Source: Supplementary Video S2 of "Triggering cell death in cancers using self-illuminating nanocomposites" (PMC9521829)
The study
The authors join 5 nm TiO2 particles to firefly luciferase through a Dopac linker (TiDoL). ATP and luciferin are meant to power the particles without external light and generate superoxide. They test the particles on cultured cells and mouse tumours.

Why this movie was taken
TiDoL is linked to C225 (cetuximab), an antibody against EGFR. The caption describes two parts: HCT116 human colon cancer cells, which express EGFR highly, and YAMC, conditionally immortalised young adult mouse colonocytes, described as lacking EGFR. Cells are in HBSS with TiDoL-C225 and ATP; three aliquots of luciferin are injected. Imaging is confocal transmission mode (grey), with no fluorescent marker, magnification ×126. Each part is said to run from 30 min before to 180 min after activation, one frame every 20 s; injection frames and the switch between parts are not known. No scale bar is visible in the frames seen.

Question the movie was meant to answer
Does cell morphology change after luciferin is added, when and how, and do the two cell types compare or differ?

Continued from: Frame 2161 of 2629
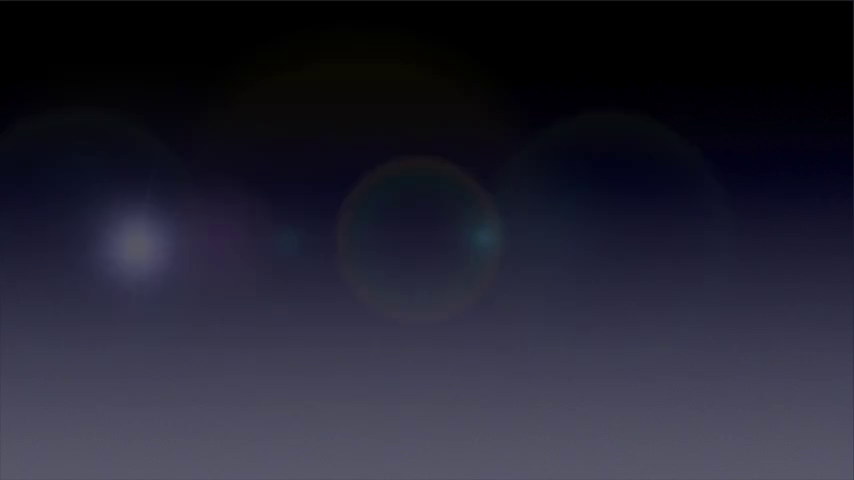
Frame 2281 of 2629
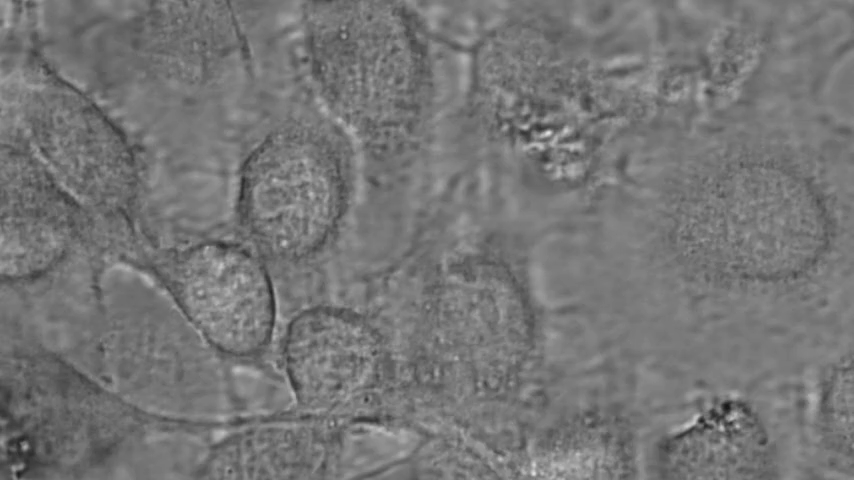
These YAMC cells are shown again before luciferin, enlarged about twofold, as compact, oval, granular bodies that remain attached, some tied together by taut strands along smooth-edged clear spaces. The card reads "Zoom", and this first image matches the resting segment cell for cell, so time has run back. The larger cells are not swollen, the closed gaps are not recovery, and nothing across the cut counts as a response. Tension and adhesion shape the cells here as they did at rest, and I see no large empty blebs or fragmentation.

The enlargement shows coarse, strongly refracting granules crowded on one side of some cells, while neighbours have few. They were there before the dose. Single 5 nm particles could not be resolved, but TiO2 aggregates would refract strongly; lysosomes, vacuoles or debris could look similar. If they are TiDoL, some stays on these cells without EGFR targeting, and injury should start beside the clusters.

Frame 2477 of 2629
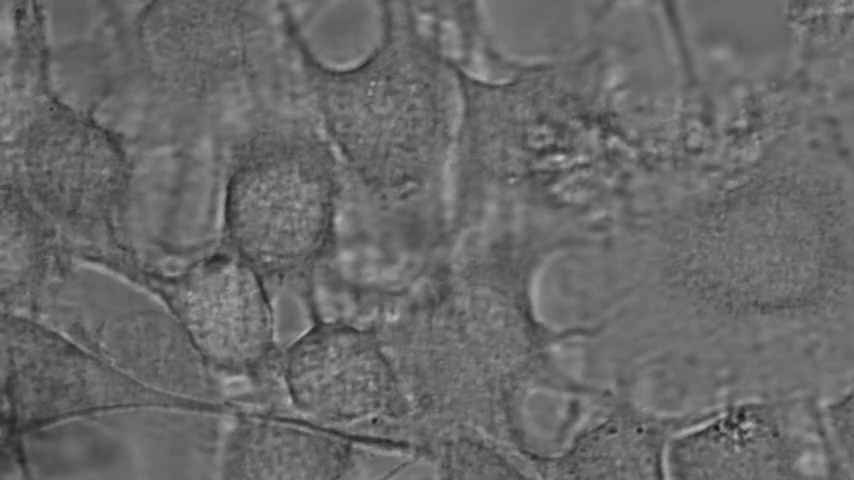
The YAMC cells draw their thin margins inward while their oval bodies stay attached, so gaps open between contacts that hold. Openings form first above the granule-bearing cell and beside the large flat cell. Later, two small oval cells part into a triangular gap, and one cell's border is pulled into a point where a contact persists. That corner implies a junction under load, and the staggered order suggests local failures of adhesion under cortical tension rather than one sudden collapse.

This is the retraction already seen in the wide view, replayed at twice the speed from just before luciferin to the point where that view ended, so it is not independent evidence. It does clarify that many smooth, clear profiles grow as spaces between cells, not as blebs.

The large granule cluster loosens and refracts less, perhaps as vesicles or aggregates redistribute or leave focus. Because the triangular gap opens well away from both obvious clusters, my suggestion that injury should begin beside them gains no support. The bodies neither fragment nor clearly swell; oxidant-driven contraction and serum-free stress both remain possible.

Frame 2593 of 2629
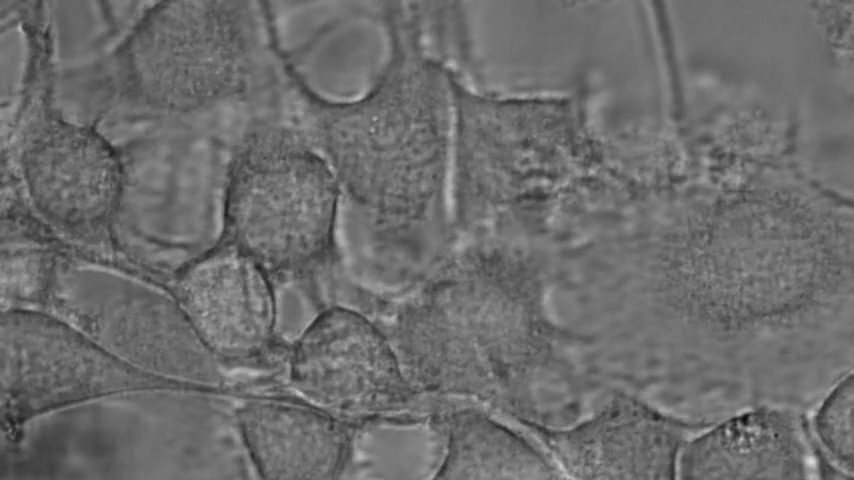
The YAMC cells keep rearranging, opening some gaps while apparently closing others, so this is not simply one-way retraction. This footage continues past the end of the wide view and is new, later time. The margin of the cell holding the large granule cluster steadily flattens from a curved arc into a straight edge ending at a sharp corner. Tension along that edge, probably an actomyosin cable, seems to have risen relative to the inward pull of the cell surface, or its anchors have been drawn apart. Its border with the neighbouring cell straightens too.

Between the lower cells a clear space opens, while the rounded clearing beside the large flat cell shrinks and fades and the one below it is lost. Other edges sharpen meanwhile, so a uniform focus shift cannot explain this; a thin margin has probably spread into them. Movement is briefly faster at the start of this stretch, after a momentary dimming of the field. A further addition could do that, but no card says so.

My earlier emphasis on contraction was therefore too narrow. Cell bodies show no widespread blebbing or fragmentation, and continued remodelling argues for working cytoskeletons. The lack of inflating spheres, unlike HCT116, fits milder injury without targeting, but does not prove EGFR explains the difference.

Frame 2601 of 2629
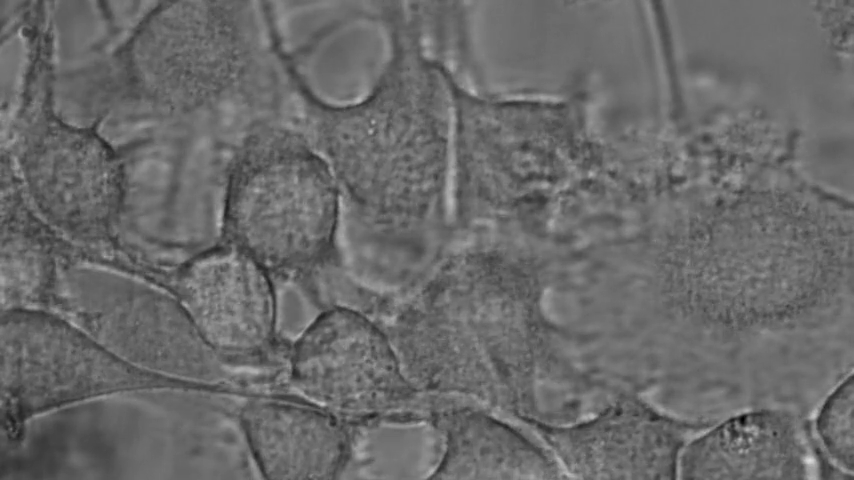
The YAMC cells continue small, local remodelling, while most edges hold their tension. The oval cell beside the ribbed clear area gradually changes its smooth, convex side into an angular one, with a corner where a faint dark line runs into that area. Its opposite border becomes more distinct. A corner forming on a rounded edge suggests that the cortex is pulled at one contact while the surface on either side of it flattens.

The ribs in the neighbouring clear area tilt and regroup over the same period. That area is therefore probably not empty saline but a very thin lamella whose folds shift with the load, although out-of-focus strands above it could look similar. If so, some openings I called gaps may be thinned cytoplasm rather than separated cells.

The straight cable-like edge, the triangular gap and the granule cluster barely change, and I see no new blebs. Such localised movement supports working cytoskeletons in at least some YAMC cells late in this clip, but does not exclude sublethal oxidative stress.

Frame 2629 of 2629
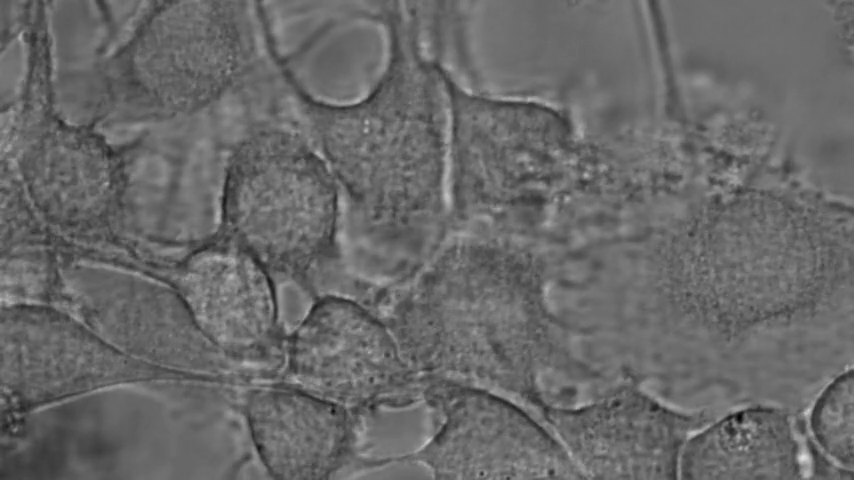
The YAMC cells keep remodelling to the end of the clip, and some tension built up earlier is now released. The straight edge of the cell holding the large granule cluster gradually bends and slopes down at its far end as the sharp corner there is lost. Its anchor probably slipped or the actomyosin cable relaxed, so the tension I inferred was transient. The oval cell beside the ribbed lamella also loses some of its angularity. Below, a thin band comes to span the gap between the lower cells, probably a cell margin or process reconnecting them, while the triangular gap persists.

Small ring-like granules become clearer in several cell bodies; vesicles could be accumulating, but focus may explain it. I see no widespread blebbing or fragmentation.

YAMC cells thus change shape after luciferin yet stay attached and mobile, with finely granular nuclei. HCT116 cells instead gained coarse nuclei and spheres that inflated from their borders and did not retract. Stillness does not separate the lines, because HCT116 cells were almost motionless before luciferin. The contrast fits EGFR-targeted injury, but shape alone proves neither superoxide as the cause nor YAMC health.

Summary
TiDoL-C225 should bind EGFR, and luciferase chemistry should then drive superoxide production at the cell surface. Real times are uncertain because cuts, repeats and two replays break the clock. The first cells are titled HCT116, and their luciferin card comes before the magnified replay described here. They began spread, under tension and already almost motionless (frames 1081–1085). Between 1085 and 1093, as the saline was apparently disturbed, their nuclei became coarser and sharper in one step, then coarsened further to a plateau by about 1289. From shortly after that step, clear spheres inflated from cell borders one after another. By 1433 several held small grains, but their outlines persisted and none of those followed retracted through 1437.

YAMC cells shifted only slightly in a short resting segment, about six or seven images shown twice (1685), and looked the same just after luciferin (1809–1817). Their thin margins then withdrew, opening gaps by 2013 and more by 2157. A magnified view replays this at twice the speed (2281–2477). It then adds new, later footage in which some openings close and edges tighten and relax (2593–2629). YAMC nuclei stayed finely granular and cell bodies attached, without widespread blebbing. The cytoskeleton therefore probably kept working, although health was not measured.

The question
The movie answers partly. Both cell types change after luciferin, but differently. HCT116 cells show nuclear coarsening (1085–1093, growing until about 1289) and lasting spheres that start soon after the step, while their borders stay almost fixed, as they were before the dose. YAMC cells show little early change (1809–1817), then margin retraction at about twice their resting pace (2013–2157), and later remodelling (2593–2629), without widespread spheres or coarse nuclei. This fits EGFR-targeted injury. However, each part has one luciferin card, the YAMC baseline is very short, and there is no untargeted, particle-free or fluid-only control here. In the paper's other movie, titled TiDoL-DC with no mention of C225, nuclei also coarsen and cells bud after a third luciferin dose but not after ATP, so the antibody may not be required. Superoxide as the cause and cell death remain unproven.

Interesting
First, HCT116 cells grow clear spheres that inflate from their borders, stop at up to more than half a nuclear length across and do not retract. Thiol-blocking chemicals make other cells shed plasma membrane vesicles, so thiol oxidation might weaken the cortex here. I am confident of the pattern, but not of this cause. Membrane and actin labels, a dye-exclusion test, catalase and thiol donors would test it.

Second, nuclear coarsening comes as a step just before the first sphere, so chromatin could be responding early to ion or ATP changes. A strand in the gap keeps its contrast, so focus alone is unlikely, but texture was already rising slowly before luciferin and the step coincides with a fluid disturbance. My confidence is moderate. Labelled histone, z-stacks, an ATP sensor and a saline-only injection would show the order and cause.

Third, some YAMC cells carry refractile granule clusters already present before luciferin, yet the triangular gap opens well away from them. They could be TiDoL aggregates held without EGFR, or simply vacuoles; my confidence is low. Labelled TiDoL, a lysosome marker and particle-free cells would separate these.

